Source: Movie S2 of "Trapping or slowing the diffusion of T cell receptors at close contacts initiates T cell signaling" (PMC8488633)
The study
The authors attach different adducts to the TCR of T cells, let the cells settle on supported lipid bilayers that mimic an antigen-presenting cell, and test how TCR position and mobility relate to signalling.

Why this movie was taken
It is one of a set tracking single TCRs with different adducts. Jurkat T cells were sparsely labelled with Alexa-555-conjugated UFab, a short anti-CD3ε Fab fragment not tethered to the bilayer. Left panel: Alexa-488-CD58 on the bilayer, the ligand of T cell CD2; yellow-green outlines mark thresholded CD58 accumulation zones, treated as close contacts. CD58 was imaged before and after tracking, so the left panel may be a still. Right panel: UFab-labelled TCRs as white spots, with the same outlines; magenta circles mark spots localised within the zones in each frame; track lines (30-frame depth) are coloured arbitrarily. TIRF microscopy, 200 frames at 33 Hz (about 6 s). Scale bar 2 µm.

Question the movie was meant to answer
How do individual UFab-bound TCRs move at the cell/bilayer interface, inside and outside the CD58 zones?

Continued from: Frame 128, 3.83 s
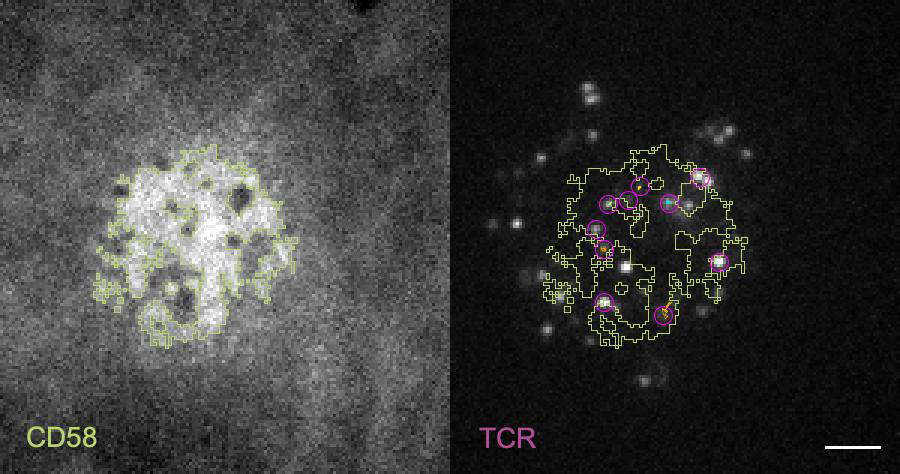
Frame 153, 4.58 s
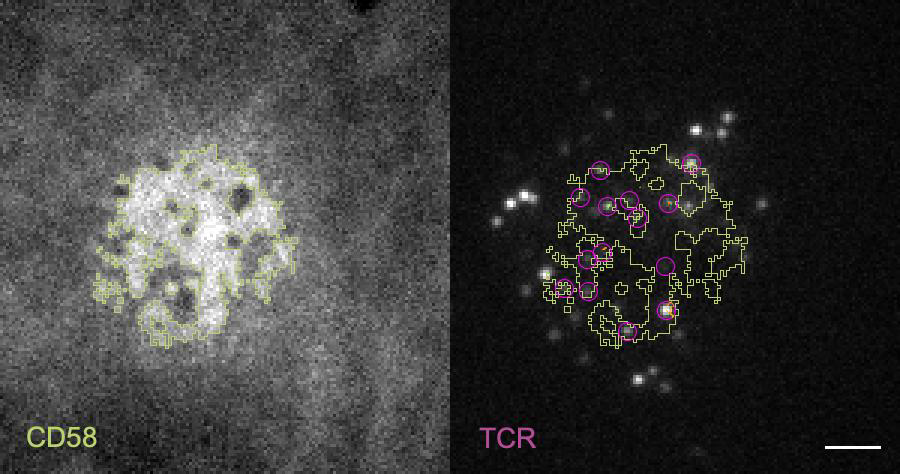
A core of nearly immobile UFab-bound TCRs persists in the close contact: at least three in-zone receptors keep their places to within about 0.1 µm for most of 0.75 s. Some lose their marks and regain them at the same position, so missed detection can split one receptor's track. The receptor in the upper CD58-poor gap also holds.

The lower-gap receptor dims in place by 3.95 s and is gone by 4.07 s, through dye loss, membrane lifting or departure. At the side edge, a bright TCR appears by 4.07 s about 0.75 µm from an earlier spot, dwells within roughly 0.2 µm until 4.46 s, then disappears; its route there is unclear. At the lower edge, a TCR several times brighter than the faint signal before it is present from 3.90 s and wanders about 0.5 µm along the zone. A dimmer spot beside it at about 4.44–4.50 s shows that this edge holds at least two receptors.

Outside, one bright spot beyond the upper edge holds from about 4.0 s and another beside the contact from about 3.95 s, again showing slow movement without CD58 enrichment. In-zone localisations range from five to fifteen, so net exclusion remains unsupported.

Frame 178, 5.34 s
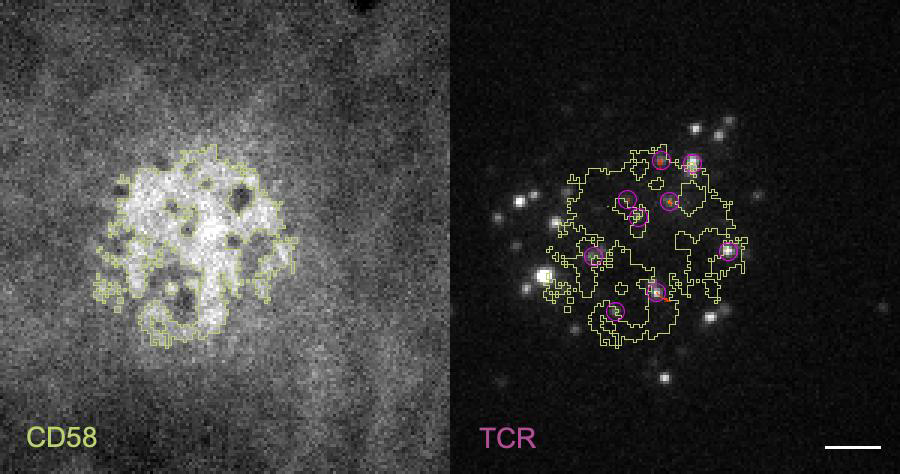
Near-immobile TCRs again appear both inside and outside the close contact, strengthening the case that CD58-rich zones are not required for slow movement. Beside the upper CD58-poor gap, an in-zone receptor stays within about 0.1 µm for 0.76 s. Just outside the contact, the bright spot noted since 3.95 s holds nearly as tightly, as does the one beyond the upper edge. Cortical actin or protein obstacles could act on both sides, though bilayer-stuck UFab remains possible outside.

The bright lower-edge receptor goes dark in a single frame at 4.62 s, probably through bleaching or blinking. A spot is back in that area by 4.83 s, and by 4.94 s two about 0.6 µm apart are resolved there; whether either is the earlier receptor cannot be told. A single spot, after holding near 0.1 µm from 5.10 to 5.22 s, shifts about 0.3 µm inward by 5.34 s.

Near the lower gap, a dim receptor appears by 4.82 s and stays put. The receptor in the upper gap, held since about 0.8 s, fades at about 4.65 s, probably through dye loss. In-zone localisations fall from fourteen to six, then recover to nine, so net exclusion remains unshown.

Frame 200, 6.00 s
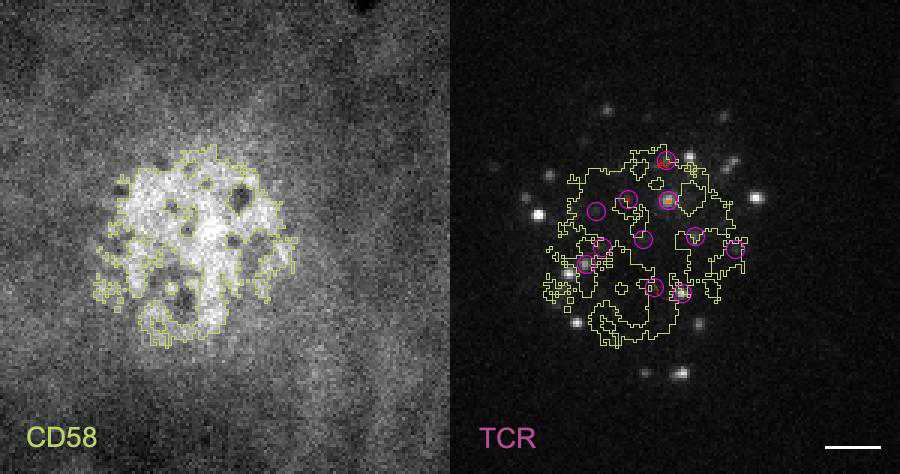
The close contact ends the movie permeable to UFab-bound TCRs, with slow receptors and a likely crossing side by side. The in-zone receptor beside the upper gap, localised in nearly every frame since 0.82 s, and a faint one in the upper centre both keep within about 0.1 µm for 0.66 s. A side receptor holds until 5.71 s and a spot about 0.4 µm away then holds, but a second receptor had already been marked near there by 5.44 s, so this need not be a hop.

The lower-edge receptor creeps inward to the zone boundary by 5.65 s, then appears to step on into the CD58-poor gap, about 0.2 µm per frame at most, until it is lost after 5.86 s some 0.9 µm from where it stood at 5.62 s. The unbroken series of positions makes one TCR leaving CD58-rich membrane without an obvious barrier the likeliest reading, though its signal falls by about half on the way, so a switch to another receptor is possible.

Outside, the bright spot beside the contact looks double at 5.55 s, so it probably holds several receptors, and is gone by 5.79 s; the long-held one beyond the upper edge is lost by 5.6 s. In-zone localisations range from eight to fourteen, ending at eleven: over six seconds these receptors showed no sustained exclusion.

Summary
The Jurkat cell's CD2 gathers bilayer CD58 into a close contact about 7 µm across, while UFab-labelled TCRs diffuse through this membrane and the wider footprint. In other work, such contacts exclude the tall phosphatase CD45, favouring TCR phosphorylation (PMC11969063); neither is visible here.

From 0.00 s, TCRs lie in the zones, in CD58-poor gaps and outside. By 0.33 s, several in-zone receptors hold within about 0.1 µm while others shift. The central receptor alternates between pausing and creeping until it goes dark in one frame at 1.27 s, probably through bleaching or blinking. Outside, the lateral group loses about 40% of its signal by 0.78 s, partly recovers by 1.03–1.15 s and fades again at 1.75 s, perhaps as membrane moves within the TIRF field. From 1.75 to 6.00 s, near-immobile receptors persist on both sides of the boundary, and several end in single-frame losses. Visible TCRs become fewer, probably largely through dye bleaching, yet about eleven remain localised in the zones at the end.

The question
Partly answered. Inside the CD58 zones, UFab-bound TCRs range from nearly immobile (for seconds at some sites) to slowly shifting (0.81–1.03 s). Outside, some rearrange quickly (0.21–0.45 s) while others hold for 1–1.5 s (about 4.0–5.5 s), so slow movement is not specific to close contacts. Long dwells are about twice as common inside the contact, gaps included, as outside. Other work found similar TCR diffusion inside and outside contacts, about 0.05 µm²/s (PMC6628812).

Receptors are present in the zones throughout, without sustained exclusion: five to nineteen are marked in each frame. In the companion movie of TCRs carrying UFabRO, only about two are, with most receptors around the zone. One boundary crossing, from zone to gap, is likely at 5.65–5.86 s. Bleaching, blinking, membrane height changes and dense labels limit tracking. The CD58 outlines are fixed, receptors are marked only within them and only tracks longer than 20 frames are drawn, so one cell cannot give comparative diffusion rates.

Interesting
1. In-zone TCRs cluster at a few fixed sites: about 44% of localisations fall at places occupied in at least a quarter of frames, against about 7% in the companion TCR-HaloTag movie and 75% in that of the strongly restricted UFabROH6. One site beside the upper CD58-poor gap is occupied in nearly every frame from 0.82 to 6.00 s. One receptor may be trapped, or a fixed obstacle may catch successive ones; a spot elsewhere that dims in two steps (2.02 and 2.17 s) suggests receptors held together. The sites are clear; the cause, and how far one cell represents others, are not. Longer tracking with actin labelled, with and without latrunculin, would test this.

2. The lateral group outside the contact loses signal and partly regains it while the zones change little, suggesting that free membrane rises and falls while adhesion steadies the contact. I am only moderately sure: one part of the group recovers before the other and the return is incomplete, so receptor movement and bleaching remain possible. A membrane dye imaged simultaneously by TIRF or interference microscopy would separate height from receptor number.

3. TCRs dwell, move and fade within CD58-poor gaps: one stays in the upper gap from about 0.8 to 4.6 s, others in the lower gap at 1.39–2.14 and 3.54–3.95 s. The gaps may be membrane pockets through which receptors exchange with adjoining contact, rather than barriers. Their presence is certain; exchange rests mainly on the one likely crossing. Sparser, photostable labels with simultaneous CD58 and CD45 imaging would show crossings and what occupies the gaps.

